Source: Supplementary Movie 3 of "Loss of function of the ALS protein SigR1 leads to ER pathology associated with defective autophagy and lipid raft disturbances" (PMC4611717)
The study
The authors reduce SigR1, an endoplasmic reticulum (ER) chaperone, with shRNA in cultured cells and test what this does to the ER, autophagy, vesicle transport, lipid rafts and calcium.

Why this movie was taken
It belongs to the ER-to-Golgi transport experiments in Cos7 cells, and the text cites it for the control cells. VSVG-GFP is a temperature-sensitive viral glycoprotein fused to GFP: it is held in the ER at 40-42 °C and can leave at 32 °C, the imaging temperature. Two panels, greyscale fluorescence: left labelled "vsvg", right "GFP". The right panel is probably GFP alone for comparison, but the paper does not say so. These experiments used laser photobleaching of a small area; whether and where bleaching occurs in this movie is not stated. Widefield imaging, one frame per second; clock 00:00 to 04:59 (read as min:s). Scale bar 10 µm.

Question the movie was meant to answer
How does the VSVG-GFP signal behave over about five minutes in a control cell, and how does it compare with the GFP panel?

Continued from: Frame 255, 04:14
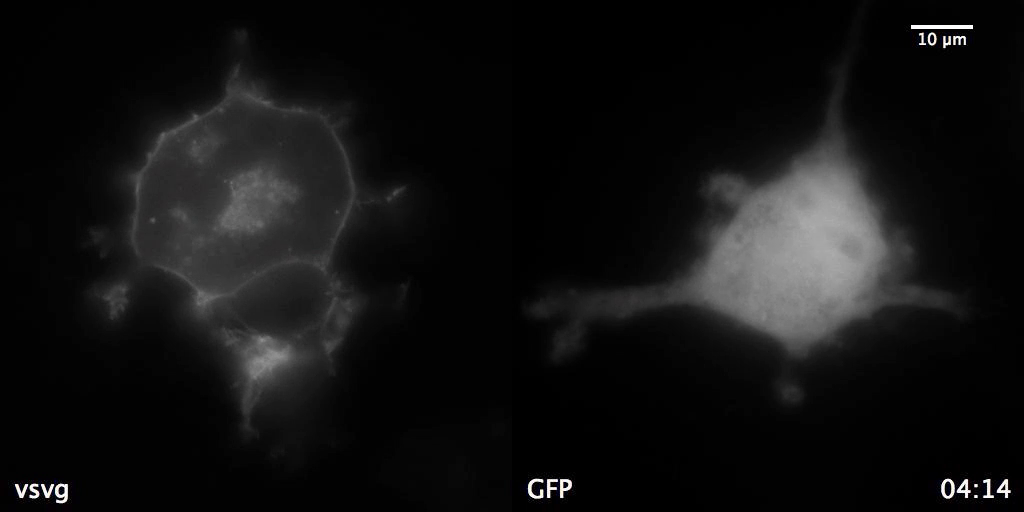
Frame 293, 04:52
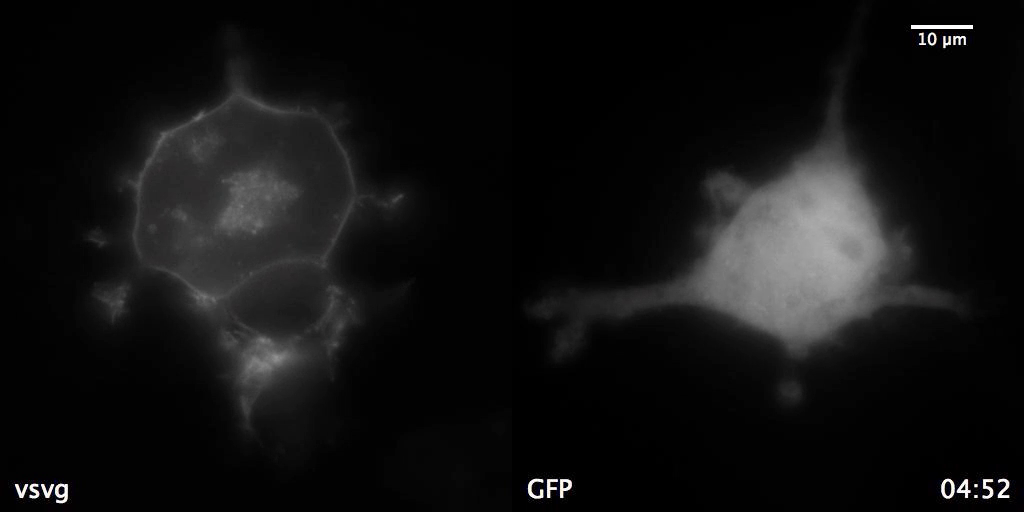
VSVG-GFP keeps the same layout: the probable Golgi cluster stays granular, and the surface remains outlined, nearly four minutes after the pulse. The bleached core is now about a tenth brighter than its flanks and has regained somewhat over a third of the signal it lost, with little further gain in this interval. The two puncta near the lateral edges behave differently. One disappears by about 04:30. The other weakens over roughly 20 s, then reappears nearby as a broad, soft disc still visible at 04:52. That favours movement out of focus over fusion for the second, and with no path from the Golgi or spreading flash, neither shows delivery.

The surface keeps remodelling, probably through actin turnover. The top projection becomes broader and more diffuse, small spikes appear along the lateral margin, and the membrane strands beside the lower gap rearrange.

Soluble GFP stays even, with its broad lateral dark spot in place. Across the movie, VSVG-GFP refilled its bleached area slowly and only in part over minutes, whereas soluble GFP levelled across its cell body within about 7 s and through its far processes within about 40 s. That contrast fits membrane-bound versus freely diffusing protein, but does not isolate ER-to-Golgi transport.

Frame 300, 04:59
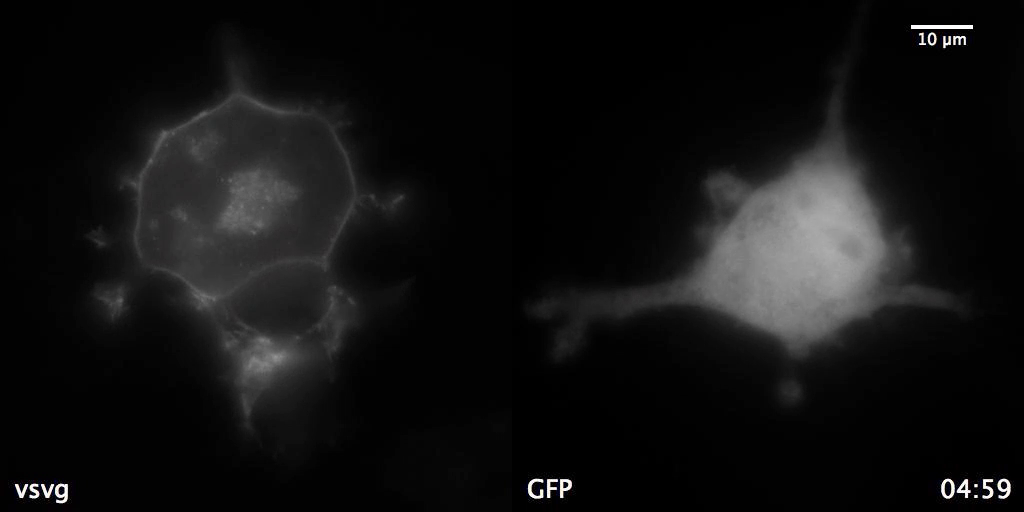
VSVG-GFP shows no net redistribution in these last seven seconds. The probable Golgi cluster remains granular, the surface is still outlined, and no dark centre returns where the laser struck. A small punctum just inside the lateral edge is faintly visible without a traceable path. Cargo in a small vesicle could do this by moving through the focal plane, so it is not evidence of delivery. The fine surface projections change only slightly, and soluble GFP stays even, with its broad lateral dark spot in place.

The movie ends with soluble GFP fully mixed but the VSVG-GFP core incompletely recovered: it has regained a little over a third of its lost signal, or nearly half after allowing for dimming of the whole cell. The fastest and most informative recovery came in the first minute or so after the pulse, with a slow rise afterwards. Because the flanks did not dim while the cluster as a whole gained signal, that recovery probably mixes local exchange with supply from outside the cluster, of which ER delivery is one candidate. One control cell gives a reference for SigR1-depleted cells, but cannot itself show what SigR1 does.

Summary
VSVG-GFP is membrane cargo that folds at 32 °C, leaves the ER, passes through the Golgi and reaches the plasma membrane. By 00:00 it already fills a probable Golgi cluster and outlines the surface, and it barely redistributes through 00:59. From 01:00 to 01:02 a laser pulse strikes both cells. At 01:03 a sharp hole, 4-5 µm wide, remains in the VSVG-GFP cluster, which has lost about half its signal above the haze. The hole starts to fill within seconds, stays clear for about 30 s, is faint by 01:42, nearly gone by 02:20 and not distinguishable by 02:58. Its core has then regained only about 30% of its loss, and rises slowly to a little over a third by 04:59, or nearly half after allowing for whole-cell dimming. Cargo re-enters gradually, by lateral movement in membranes, exchange with unbleached Golgi, ER-derived carriers or a mixture.

The protein in the GFP panel behaves as soluble GFP. At 01:03 it shows a broad gradient, from about 57% of its pre-pulse level at the laser site to above 90% across most of a far process. The body levels within about 7 s and the far processes within 30-40 s. The VSVG-GFP cell meanwhile keeps remodelling its projections, probably through actin turnover.

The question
The movie answers this partly. VSVG-GFP stays in a Golgi-like cluster and at the surface, and a bleached part of the cluster loses its visible hole in roughly 75-115 s, with half of what it will regain back by about 01:50. That recovery is slow and incomplete (01:03, 01:42, 02:20, 02:58, 04:59). Soluble GFP re-equilibrates within seconds in the body (01:03 to 01:10), as expected for free diffusion.

The movie does not show how fast cargo moves from ER to Golgi. Much of the cluster escaped bleaching and could supply the hole, and no carrier can be followed. With one cell per panel and no SigR1-depleted cell, it cannot show any effect of SigR1; Supplementary Movie 2 has panels labelled control, SigR1 shRNA, thapsigargin and tunicamycin with the same kind of pulse, again one cell each.

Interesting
1. The probable Golgi may be resupplied from outside itself. The cluster's total signal above the haze rises by about a quarter between 01:04 and 02:58, while the neighbouring granular cargo dims no more than the whole cell. Exchange within the cluster alone would not raise the total. My confidence is moderate, because focus, out-of-focus membrane and GFP returning from a dark state could contribute. The thapsigargin panel of Supplementary Movie 2, where a bleached hole stays equally dark for four minutes, argues against a large dark-state effect if it too shows VSVG-GFP. Bleaching the whole cluster, with a Golgi marker and confocal imaging, then comparing with half-cluster bleaching, would separate the sources.

2. One pulse depletes soluble GFP throughout its cell. The whole-cell signal falls by about a fifth from 00:59 to 01:10, and the long far process dims from base to tip by 01:42, as bleached molecules enter it. I am confident of this spread; the exact loss is less certain because a dark state may partly revive. An unpulsed cell as control would test it.

3. The broad dark spot in the GFP cell is present at 00:00 and persists to 04:59, so it is not a bleaching remnant. It could be a vacuole, another large organelle or, if it lies within the nucleus, a nucleolus. I am confident that it persists, but not of its identity. Lysosomal, nuclear and nucleolar markers would distinguish these.

